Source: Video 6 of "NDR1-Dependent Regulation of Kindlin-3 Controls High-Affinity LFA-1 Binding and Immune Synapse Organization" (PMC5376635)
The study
The authues image single molecules of ICAM-1 binding to the integrin LFA-1 in the immunological synapse of mouse T cells, and test what Rap1 signalling and integrin regulators do in it. T cells settle on a glass-supported lipid bilayer carrying ICAM-1 and a peptide-MHC complex that their receptor recognises.

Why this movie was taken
It is part of the description of where integrin regulators sit in the synapse of living cells. A cultured OT-II T cell blast (ovalbumin-specific mouse CD4 T cell, activated in culture) expresses EGFP-tagged kindlin-3 (green), an integrin activator. Red is sparsely dye-labelled ICAM-1 in the bilayer; at this slow frame rate freely diffusing molecules blur out, so discrete red spots are taken as ICAM-1 held by LFA-1. The view is of the cell-bilayer contact, probably by TIRF microscopy. Single panel, one frame every 10 s, printed clock 00:00 to 11:50 (min:s). Field 17.5 × 17.5 µm. Peptide-MHC is not shown.

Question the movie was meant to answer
How is kindlin-3 distributed over the contact area over time, and how do the positions of bound ICAM-1 relate to it?

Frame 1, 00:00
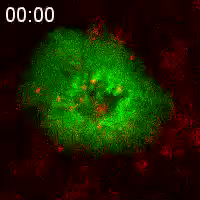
The T cell has already spread on the bilayer and organised its contact, so we join a formed synapse rather than its birth. Its receptor reads peptide-MHC, while the integrin LFA-1 grips ICAM-1. From other work, receptor signalling through Rap1 brings talin to the LFA-1 β2 tail, and kindlin-3 binds a separate site on that tail; together they favour the high-affinity state, and inward actin flow loads the bond. In a mature synapse, LFA-1 typically forms a ring (pSMAC) around a receptor-rich centre (cSMAC). The movie asks whether kindlin-3 follows that plan and where bound ICAM-1 sits relative to it.

Kindlin-3 occupies the whole footprint, roughly 10 by 13 µm, but is densest in an uneven ring around a depleted, off-round centre, with a dimmer outer lamella. That resembles a pSMAC around a cSMAC, although without the peptide-MHC signal the centre is a guess; membrane lifted off the glass would also look dark in TIRF. Compact ICAM-1 spots, presumably LFA-1-held, lie mostly in the ring and along its inner edge, with a few farther out. The largest patch sits inside the kindlin-poor centre, so not every ICAM-1 signal follows kindlin-3. Beyond the cell, ICAM-1 is mostly hazy, as expected for free diffusion.

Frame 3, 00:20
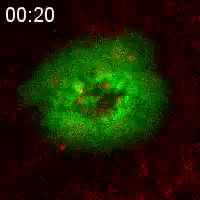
The T cell reshapes its outer lamella while keeping its inner adhesive zone in place. Within 20 s one upper lobe withdraws by roughly 2 µm and the neighbouring margin advances by a similar amount, probably through local actin polymerisation and retraction. The kindlin-3 ring and its depleted centre keep their position, suggesting that the ring is more stably anchored than the edge.

ICAM-1 spots turn over much faster than this pattern. The large central patch is gone within 10 s, so it was not a stable central store; unbinding, movement or bleaching could explain the loss. Two spots on the ring's inner margin, one beside a dense kindlin-3 cluster, probably persist with little net movement, while a new one appears at the edge of the depleted centre. Another spot stays fixed as the advancing margin covers it, and one remains at or just beyond the opposite edge. Some compact spots may therefore be ICAM-1 immobilised in the bilayer rather than held by LFA-1.

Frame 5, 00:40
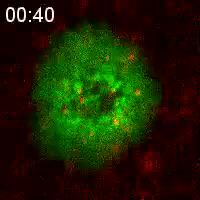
The T cell keeps its adhesive centre in place while the lamella around it remodels. A side lobe withdraws by about 1.1 µm and the margins at right angles to it advance by a similar distance, so the footprint's long axis swings by roughly 70° within 20 s. Local actin assembly and retraction could drive this. The kindlin-3 ring and its depleted centre barely shift, so edge movement and adhesive zone appear mechanically uncoupled.

Two ICAM-1 spots on the ring's inner margin stay put in every frame, consistent with long-lived LFA-1 bonds, although rebinding at one site or ICAM-1 stuck in the bilayer would look the same. The upper-flank spot that the margin had covered is also still in its place at 00:40, after the margin has drawn back by about 1 µm, so it is not carried with the edge. Other spots are brief: the one at the top of the depleted centre is gone within 10 s, as is the one at the opposite cell edge, unless that one bleached. By 00:40 new spots appear in dense kindlin-3 and in the dimmer outer zone, so dense kindlin-3 is not required for a spot to form.

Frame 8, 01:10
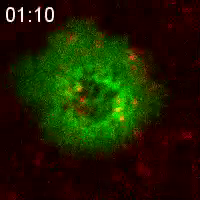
The T cell keeps reshaping its lamella, now faster on one side. It first pushes out a pointed protrusion at the top of the footprint, then pulls it back. In the last 10 s a broad, kindlin-dim lobe advances over a micrometre on one flank while the lower margin withdraws by a similar distance. Actin assembly and retraction are probably alternating around the perimeter. The kindlin-3 ring stays in place, with its densest arc on the flank opposite the new lobe, so kindlin-3 does not concentrate where the edge advances.

The two inner-margin ICAM-1 spots persist, with at most slight shifts, so their bonds or binding sites have lasted over a minute. So has the upper-flank spot seen since 00:00: it holds its position as the edge recedes almost onto it, from 1 µm to about 0.1 µm away, and spreads past it again. A site that ignores the margin in this way suits ICAM-1 stuck in the bilayer better than a bond tied to the moving lamella, although a stationary LFA-1 bond remains possible. By 01:10 new spots cluster in the densest kindlin-3 arc, which had no clear spots 10 s earlier, so abundant kindlin-3 may favour binding without guaranteeing it.

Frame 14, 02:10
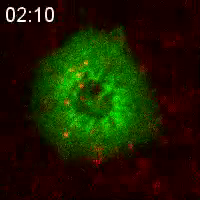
The T cell redirects its protrusion while the middle of its adhesive zone is rearranged. The kindlin-dim side lobe withdraws by about 2 µm between 01:20 and 01:40, while the upper margin extends into a pointed lobe, which then collapses by roughly 2 µm in the last 10 s. Actin-driven spreading and retraction probably underlie this. Kindlin-3 fills the new lobe only dimly and stays densest in the ring. Within the ring, the upper part of the centre darkens to about a third of the footprint's typical level by 01:40, while the lower part holds moderate kindlin-3, so the depleted centre is not a fixed hole.

The two inner-margin ICAM-1 spots remain within about 0.5 µm of their places, one of them often faint, so these sites have now lasted just over two minutes. The upper-flank spot holds until 01:50 and is then missing, with the margin still about 0.4 µm beyond it; unbinding, blinking or bleaching would each do this. By 02:10 most ring spots lie on the flank opposite the densest kindlin-3 arc, which has no clear spot. Still, about two-thirds of all spots lie in the kindlin-rich 40% of the footprint, so kindlin-3 may favour binding without fixing where it happens at a given moment.

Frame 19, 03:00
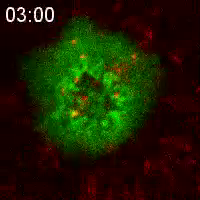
The T cell shifts its protrusive activity around its perimeter, and its adhesive zone now looks less even. A kindlin-dim lobe spreads down one flank by 02:20–02:40, then its lower part withdraws. The lower margin opposite retracts as the margin above it advances, each by about 1.5 µm, and a new upper lobe forms by 03:00. Local actin assembly and retraction probably drive this. From 02:40 the kindlin-3 ring looks more broken, around a centre that stays dark in its upper part and moderate in its lower part, so the earlier picture of a fixed ring needs loosening.

The lower inner-margin ICAM-1 spot stays put; the upper one appears about 0.8 µm outward at 02:40, by movement or replacement. The upper-flank spot is back by 02:20, within about 0.3 µm of where it was last seen at 01:50, and holds still as kindlin-3-bearing lamella spreads about 1 µm past it. Returning to one place after 20 s suits a blinking dye on ICAM-1 stuck in the bilayer, or a fixed site that refills, better than a fresh LFA-1 bond. A spot in the dense arc lasts 20 s and ends nearer the centre, so dense kindlin-3 does not exclude binding.

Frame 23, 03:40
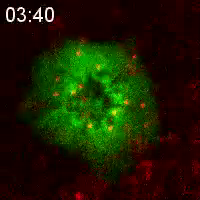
The T cell elongates, then lets one end go. From 03:00 to 03:30 the lower margin pushes out by about 2.3 µm while the upper lobe stays extended and the flanks narrow. In the last 10 s the upper lobe collapses by nearly 2 µm as a flank spreads again. Actin assembly and contraction probably drive this; kindlin-3 brightens just behind the collapsed margin, perhaps through compression of the lamella. Its ring persists, with the dark part of the centre shrinking to a narrow cleft.

Several ICAM-1 spots around the centre last 20–40 s. One on its upper inner margin creeps about 0.7 µm inward, as LFA-1 bonds coupled to slow actin flow might, while the lower inner-margin site, now at the edge of the dark centre, barely moves and has been present since 00:00. The upper-flank spot also stays fixed as the margin recedes onto it, passing about 0.1 µm inside it at 03:30, which again favours ICAM-1 stuck in the bilayer over a bond carried by the cell. By 03:40 spots are scattered through dense ring and dim lamella, with only half of them in the kindlin-rich 40% of the footprint, so at this moment kindlin-3 density is a weak guide to binding.

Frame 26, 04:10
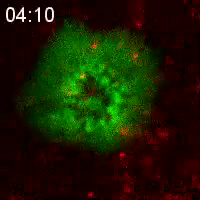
The T cell trades protrusion around its edge again, while its kindlin-3 ring holds its place and looks more clustered. Within 10 s the lower lobe withdraws by 1.5–2 µm as a kindlin-dim lobe spreads over the adjacent flank; that lobe pulls back by 04:10. From 03:50 the upper margin advances 1.5–2 µm, and the opposite flank re-extends in the last 10 s. Actin assembly and contraction probably alternate locally. By 04:10 separate kindlin-3 clumps border the dark cleft, perhaps clusters of kindlin-bound integrin.

The upper-flank ICAM-1 spot stays at the same place for all 30 s as the lamella spreads from its position to about 1.4 µm past it, as it has through earlier swings of the margin; ICAM-1 stuck in the bilayer is the simplest reading. The lasting site at the inner margin of the ring fades but remains just detectable. A spot at the top of the centre holds from 03:50, whereas a pair beside the centre at 04:00 vanishes by 04:10. Fewer clear spots remain then, through unbinding or bleaching, and the densest kindlin-3 arc has almost none: kindlin-3 persists where labelled bonds do not.

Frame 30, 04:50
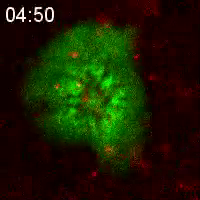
The T cell now sends its protrusion toward the lower margin while withdrawing one flank. The lower lobe advances steadily by about 2 µm in 40 s, carrying only dim to moderate kindlin-3. The upper flank beside it draws back by over 1.5 µm, mostly after 04:20; the opposite flank spreads slightly, then retracts. Actin assembly and contraction probably drive this. The kindlin-3 clumps stay around the centre, but by 04:50 patchy signal has partly filled the dark cleft.

The upper-flank ICAM-1 spot gives the clearest test so far. It stays put for all 40 s, nearly five minutes after it was first seen, and is still there after the margin has passed 0.1–0.2 µm inside it, so ICAM-1 stuck in the bilayer is likelier than an LFA-1 bond, unless a thin membrane strand, too faint to see, still holds it. On the inner margin, a spot beside dense kindlin-3 holds within about 0.5 µm from 04:20, as a lasting LFA-1 bond might. At 04:30–04:40 that spot and the lasting site next to it merge into an elongated ICAM-1 patch at the edge of the pale centre; by 04:50 they are separate again, and the lasting site is where it was.

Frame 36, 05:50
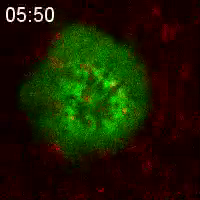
The T cell exchanges its lopsided outline for a rounder footprint. Its lower lobe withdraws by almost 2 µm by 05:20, while the upper flank that had drawn back advances more than 1 µm, mainly by 05:20. The opposite flank re-extends about 1 µm from 05:30, probably by local actin assembly. Kindlin-3 stays dim in this new lamella, but the adhesive zone itself is rebuilt: by about 05:00 kindlin-3 has filled the former dark cleft to the footprint's typical level, leaving clusters separated by short dark gaps. One cluster forms a loop about 1.3 µm wide at 05:10–05:20; an actin-rich core excluding kindlin-3 is possible, but untested.

The clearest lasting ICAM-1 site stays within about 0.3 µm for the full minute, as it has since 00:00, in moderate kindlin-3 on the inner side of the ring. Nearly six minutes in one place could be repeated rebinding to LFA-1 or ICAM-1 stuck in the bilayer. By 05:50 other spots lie within the ring's clusters. The upper-flank spot vanishes in one step between 04:50 and 05:00, as bleaching of a single dye or loss of one molecule would; this does not argue against stuck ICAM-1. Outside the cell, one compact spot holds from 05:10 to 05:20, so brief stillness alone does not prove LFA-1 binding.

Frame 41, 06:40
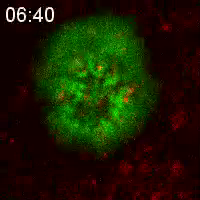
The T cell moves its lamella forward on one flank while the depleted centre of its adhesive zone re-forms in a new place. The side lobe draws back by over 1 µm, mostly after 06:00. The upper margin away from it advances by roughly 2 µm, carrying only dim to moderate kindlin-3, so edge growth still does not recruit it strongly. Local actin assembly and contraction probably drive both. Kindlin-3 thins in the lower part of the centre, to a little over half the footprint's typical level by 06:40, nearly 2 µm below the cleft that filled earlier; local loss of kindlin-3 or membrane lifting off the glass could do this.

The long-lived ICAM-1 site stays within about 0.3 µm throughout, beside a kindlin-3 cluster rather than in the depleted pocket. It broadens into a patch at 06:20 and is compact again by 06:30, suggesting that more than one ICAM-1 visits a retained site; it need not be one unbroken bond. More spots appear at 06:20–06:30, in ring, centre and lamella, and several are gone by 06:40. One on the upper inner margin shifts about 0.5 µm inward within 10 s, by actin-coupled transport or replacement. By 06:40 two spots flank the densest kindlin-3 arc and another sits in a small kindlin-3 cup: close association, but not a rule.

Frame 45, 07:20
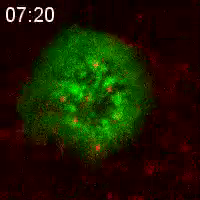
The T cell redirects its spreading, pulling back the upper lamella it had just advanced and pushing out a lobe on the opposite lower flank. The upper shoulder withdraws by about 2 µm, mostly after 07:00, while the kindlin-dim lobe extends by about 2.5 µm, fastest from 06:50 to 07:10, then begins to retract. Actin assembly and contraction probably drive this. The kindlin-3 clusters hold, and the new depleted pocket in the lower centre is darkest at 07:00, at about 0.4 of the footprint's typical level, while the place of the earlier cleft is now kindlin-rich.

The long-lived ICAM-1 site stays within about 0.2 µm, now for over seven minutes in all, despite the edge remodelling and the move of the depleted centre. That indifference fits a site fixed in the bilayer at least as well as an LFA-1 bond. A broader ICAM-1 patch in a nearby kindlin-poor pocket is gone by 07:00. The upper inner-margin spot returns about 0.5 µm outward by 06:50, then holds, which weakens my reading of its earlier inward shift as actin transport; nearby sites may simply alternate. By 07:20 most spots lie in or beside kindlin-3 clusters, but one lies in the dim lower lamella.

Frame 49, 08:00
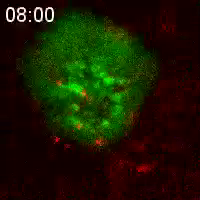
The T cell swings its spreading from the lower flank to the upper half of its footprint, around a steady cluster pattern. The lower side lobe withdraws by about 2 µm and the lower margin by over 1 µm, the latter after 07:40. Meanwhile the upper margin advances more than 1 µm, fastest from 07:40 to 07:50, with dim, even kindlin-3. Actin assembly and contraction probably drive this. Individual kindlin-3 clusters around the centre stay within about 0.5 µm over these 40 s, while the edge is redrawn.

The long-lived ICAM-1 site gains a brighter spot about 0.5 µm away, at the tip of a dense kindlin-3 cluster, by 07:40. This spot lasts to 08:00 while a fainter tail remains behind, suggesting neighbouring binding sites rather than simple transport. Two other inner-ring spots vanish by 07:30. The lower-lamella spot disappears at 07:40 but one reappears within about 0.5 µm at 08:00, by rebinding or blinking. Spots just outside the withdrawn margin could be ICAM-1 on trailing membrane or stuck in the bilayer.

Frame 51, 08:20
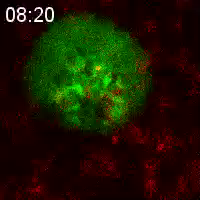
The T cell is contracting its lower lamella, steadily at about 0.7 µm per 10 s, and rounding its footprint to roughly 10.5 µm across. Both flanks also draw in slightly, without a clear new lobe, so retraction now outweighs protrusion: after eight minutes in which lobes largely cancelled, the cell loses over a tenth of its contact area, from about 96 to 85 µm². The main kindlin-3 clusters hold within about 0.3 µm as the edge reaches the lower ring. There a cluster fades by 08:20, leaving the ring open toward the retracting margin, perhaps through kindlin-3 release or membrane lifting out of the TIRF field.

ICAM-1 leaves the tip of the dense kindlin-3 cluster by 08:10, but signal remains about 0.5 µm away at the long-lived site, more weakly by 08:20, which supports neighbouring binding sites. Spots on the lower ring and lower margin vanish by 08:10. A new spot directly overlaps a kindlin-3 cluster at 08:20; that cluster was already present, so kindlin-3 preceded visible binding. One spot outside the margin appears about 0.7 µm closer to the cell at 08:10, then disappears, favouring trailing membrane or a different molecule over stuck ICAM-1.

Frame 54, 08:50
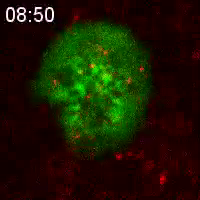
The T cell stops contracting its lower lamella and turns it outward again. The lower margin stalls until 08:30, then advances about 2 µm, faster in the last 10 s, while the upper margin and one flank draw in by roughly 1 µm. Actin assembly at one side and contraction elsewhere probably elongate the footprint, but little of the lost contact area returns. Kindlin-3 enters the new lamella only dimly; its main clusters stay within about 0.4 µm, and the lower ring still has a gap.

The long-lived ICAM-1 site holds within about 0.2 µm throughout, now nearly nine minutes in all. In the upper ring, a spot on or beside dense kindlin-3 lies about 0.6 µm inward at 08:30 and back outward by 08:40, which suits switching between nearby sites better than steady inward transport. By 08:50 new spots sit in the dim flanks. Just beyond the advancing margin, one spot stays put from 08:40, before visible kindlin-3 reaches it: immobile ICAM-1 is plausible, though very thin membrane could be missed.

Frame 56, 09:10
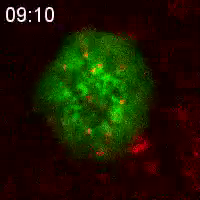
The T cell turns its spreading from the lower margin to the lower side flank, probably through local actin assembly. Its lower margin advances another 0.7 µm by 09:00, then stalls. In the last 10 s the flank advances by about 1 µm, filling a notch with dim kindlin-3, while the upper margin and shoulder draw in by a little under 1 µm. The main kindlin-3 clusters hold, but moderate signal fills much of a kindlin-poor pocket on the side of the ring facing the new lamella.

The long-lived ICAM-1 site stays within about 0.2 µm, now beyond nine minutes. At an upper kindlin-3 cluster, one ICAM-1 spot becomes an adjacent pair by 09:10, and a new spot overlaps the tip of a dense lower cluster. The two flank spots shift by about 0.5 µm, then vanish, so dim-lamella binding looks briefer here.

The spot beyond the lower margin does not stay put: by 09:00 its site is empty, with one nearly 2 µm away, which weakens my case for immobile ICAM-1 there. The broad patch beside the cell at 09:10 suggests aggregated ICAM-1 rather than single bonds.

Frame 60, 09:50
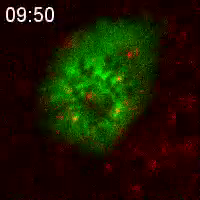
The T cell stretches along a diagonal, then releases one end, while its inner adhesive zone stays put. The lower flank pushes out by about 2.5 µm by 09:30 and collapses by a similar distance over the next 20 s. The opposite upper shoulder advances about 2 µm and remains extended, and the other lower flank draws in by over 1 µm. Actin assembly and contraction probably drive this; kindlin-3 stays dim in the new lamella and clustered around the depleted pocket.

The long-lived ICAM-1 site holds within about 0.2 µm, now for roughly ten minutes. The upper-cluster pair leaves by 09:30 though its kindlin-3 remains. Another spot occupies a pre-existing lower cluster from 09:30 to 09:50, so binding again appears after kindlin-3. By 09:50 a spot in the upper lamella lies about 0.8 µm farther out, contrary to inward actin transport.

The outside patch is lost by 09:20, so a stable immobile aggregate is unlikely; other compact spots off the cell still caution against equating every spot with LFA-1 binding.

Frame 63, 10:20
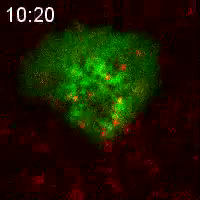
The T cell shifts its spreading to the upper side flank and pulls in the lamella beneath it, bending the footprint into a broad, tapering shape. Both movements are fastest from 10:00 to 10:10: the new lobe advances about 2 µm as the lower flank withdraws by roughly 1–2 µm. The upper shoulder draws back about 1 µm in the last 10 s. Actin assembly and contraction probably drive this. Kindlin-3 enters the lobe dimly, while its clusters stay around the depleted pocket.

The long-lived ICAM-1 site holds within about 0.2 µm; it dims at 10:00–10:10 and is bright again by 10:20, as blinking or exchange of molecules at one place would give. At the lower end of a dense kindlin-3 cluster, one spot holds within about 0.3 µm from 10:00, and another joins the cluster's upper end by 10:20. Two more, by the retracted flank and at the lower margin, stay put from 10:10. By contrast, the new lobe has only faint signal, so fresh contact does not immediately bring lasting visible binding. The earlier lower-cluster spot is gone by 10:00.

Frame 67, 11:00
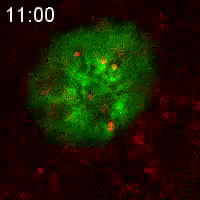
The T cell re-spreads its retracted lower flank and trades its tapering shape for a nearly round footprint by 10:40. The flank fills over 2 µm, fastest from 10:20 to 10:40, as the side lobe above it draws in about 1 µm; in the last 10 s the upper shoulder re-extends by about 1 µm and lengthens the footprint again. Local actin assembly and contraction probably drive this, with kindlin-3 dim to moderate in the new lamella and its main clusters little moved.

Just before the flank filled, ICAM-1 spots lined its margin, some slightly beyond visible kindlin-3. Only one possible counterpart remains at 10:40, and it is gone by 10:50, so these contacts, if LFA-1-held, were brief. The long-lived ICAM-1 site persists within about 0.3 µm, now for eleven minutes.

The spot below the dense kindlin-3 cluster shifts about 0.4 µm over 40 s, around the ring, and one on the upper inner ring about 1.1 µm from 10:30, partly around the ring and partly outward. Neither runs inward: sideways drift or successive neighbouring bonds fit better than centripetal actin transport.

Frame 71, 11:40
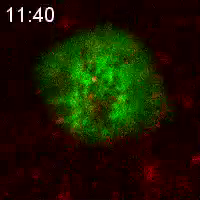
The T cell extends a new lamella on its lower side flank, by over 1.5 µm and mainly from 11:10 to 11:30, while the opposite lower flank draws in over 1 µm and the upper shoulder about 1 µm. Local actin assembly and contraction probably drive this. Kindlin-3 stays dim in the new lamella and dense around the depleted pocket.

The long-lived ICAM-1 site holds within about 0.2 µm, now for nearly twelve minutes. A second spot appears beside a dense kindlin-3 cluster at 11:20 and stays put. Another overlaps a pre-existing cluster only at 11:30.

Other spots shift in different directions: one on the flank holds, then lies about 0.8 µm inward at 11:30, as actin transport or replacement would give, while an upper-ring spot drifts outward and vanishes. The spot below the dense cluster steps outward over 1 µm to just beyond the margin by 11:20, then disappears. My earlier around-the-ring reading does not hold for it; trailing membrane or successive molecules are likelier.

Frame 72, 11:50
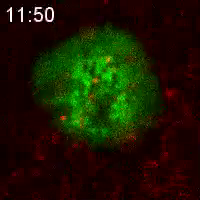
The T cell ends the movie still remodelling its lamella around a persistent adhesive zone. The side flank beyond the densest kindlin-3 arc draws back by a little under 1 µm, while the opposite flank spreads by roughly 0.5 µm, probably through local actin contraction and assembly. The main kindlin-3 clusters barely move.

The long-lived ICAM-1 site and the spot beside a dense kindlin-3 cluster both stay within about 0.2 µm. Another spot appears at the tip of a kindlin-3 cluster already present at 11:40, and one lies farther out in dim lamella, about 0.4 µm from an earlier spot. Spots lining the retracting margin are lost, consistent with LFA-1 release, though bleaching remains possible.

Over the movie, kindlin-3 marks an inner zone whose clusters and depleted centre slowly rearrange, inside a dim lamella. ICAM-1 spots favour that zone: the kindlin-richest fifth of the footprint holds about 40% of them, the poorest fifth under 10%. The association is statistical rather than strict, since spots also form in dim lamella and leave dense arcs empty. The two most lasting sites stay fixed while the edge and kindlin-3 rearrange, so they may be ICAM-1 stuck in the bilayer rather than LFA-1 bonds.

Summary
The T cell maintains a kindlin-3-rich adhesive zone beneath a restless lamella. From other work, receptor signalling through Rap1, talin and kindlin-3 favours LFA-1's high-affinity state, and actin flow loads its bonds with ICAM-1.

At 00:00 the synapse is already formed. Kindlin-3 covers the footprint, densest in an uneven ring around a depleted centre and dimmer outside it. The cell repeatedly extends and withdraws lobes by 1–2.5 µm within tens of seconds, probably through local actin assembly and contraction; the edge loses most of its earlier outline within 30–40 s. For eight minutes protrusion and retraction balance, at about 100 µm² of contact. At 08:00–08:20 the lower lamella contracts, and although it re-extends by 08:50 the contact stays near 87 µm². New lamella carries only dim to moderate kindlin-3. The adhesive zone also changes, more slowly: by 04:10 the ring has split into clumps, around 05:00 its dark cleft fills, and by 07:00 a new depleted pocket has opened nearly 2 µm lower.

Most ICAM-1 spots are seen in a single frame. One site is present in every frame from 00:00 to 11:50, and another, on the upper flank, in nearly all frames to 04:50.

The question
Yes, with limits. Kindlin-3 spans the contact, is concentrated in an irregular, slowly rearranging inner zone, and is dim in the lamella (00:00, 03:00, 07:00, 11:50).

ICAM-1 spots favour the same zone. Leaving out the longest-lasting sites, the kindlin-richest fifth of the footprint holds about 40% of spots and the poorest fifth about 7%; kindlin-3 measured 30 s earlier gives nearly the same bias. Spots are also about four times denser under the cell than outside it, and likelier to last to the next frame, so most probably need the cell. This agrees with other work placing high-affinity LFA-1 in a more central ring (PMC10137042) and showing that loss of kindlin-3 binding weakens LFA-1–ICAM-1 bonds (PMC8826073). At any one moment the match is loose: spots form in dim lamella, and the densest arc can lack them (02:10, 04:10). Much of the bias is shared with distance from the edge, so kindlin-3 itself is not shown to be the cause. Sparse labelling hides most ICAM-1, and bleaching can end spots.

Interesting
The most lasting ICAM-1 sites may not be adhesion. The upper-flank site keeps its place while the margin swings between about 2 µm outside and 0.2 µm inside it, goes dark for 20 s and returns, then vanishes in one step at 05:00. The inner site shares its slow drift, about 0.8 µm over the movie, with the off-cell ICAM-1 haze, so the field probably drifts and both sites are still relative to the bilayer. A companion movie also shows an ICAM-1 site beside a cell lasting about 15 min. I am confident that these sites are immobile; that they are ICAM-1 stuck in the bilayer is likely for the flank site and open for the inner one, whose broadening at 06:20 could mean rebinding. Blocking LFA-1 would test this.

The kindlin-3 pattern outlasts the edge's shape, fading over one to two minutes rather than about 30 s, so the adhesive zone may be mechanically uncoupled from the lamella. The observation is strong, the mechanism a guess. Imaging F-actin, then inhibiting Arp2/3 or myosin II, could separate protrusion from anchorage; a membrane marker would show whether dark gaps are lifted membrane.

The ICAM-1 spots show no consistent inward motion: some hold, while others shift outward or sideways (09:50, 10:30–11:00). LFA-1 bonds may slip relative to actin flow, or spots may be successive molecules. Confidence is low at 10 s intervals; faster tracking alongside actin speckles would decide.

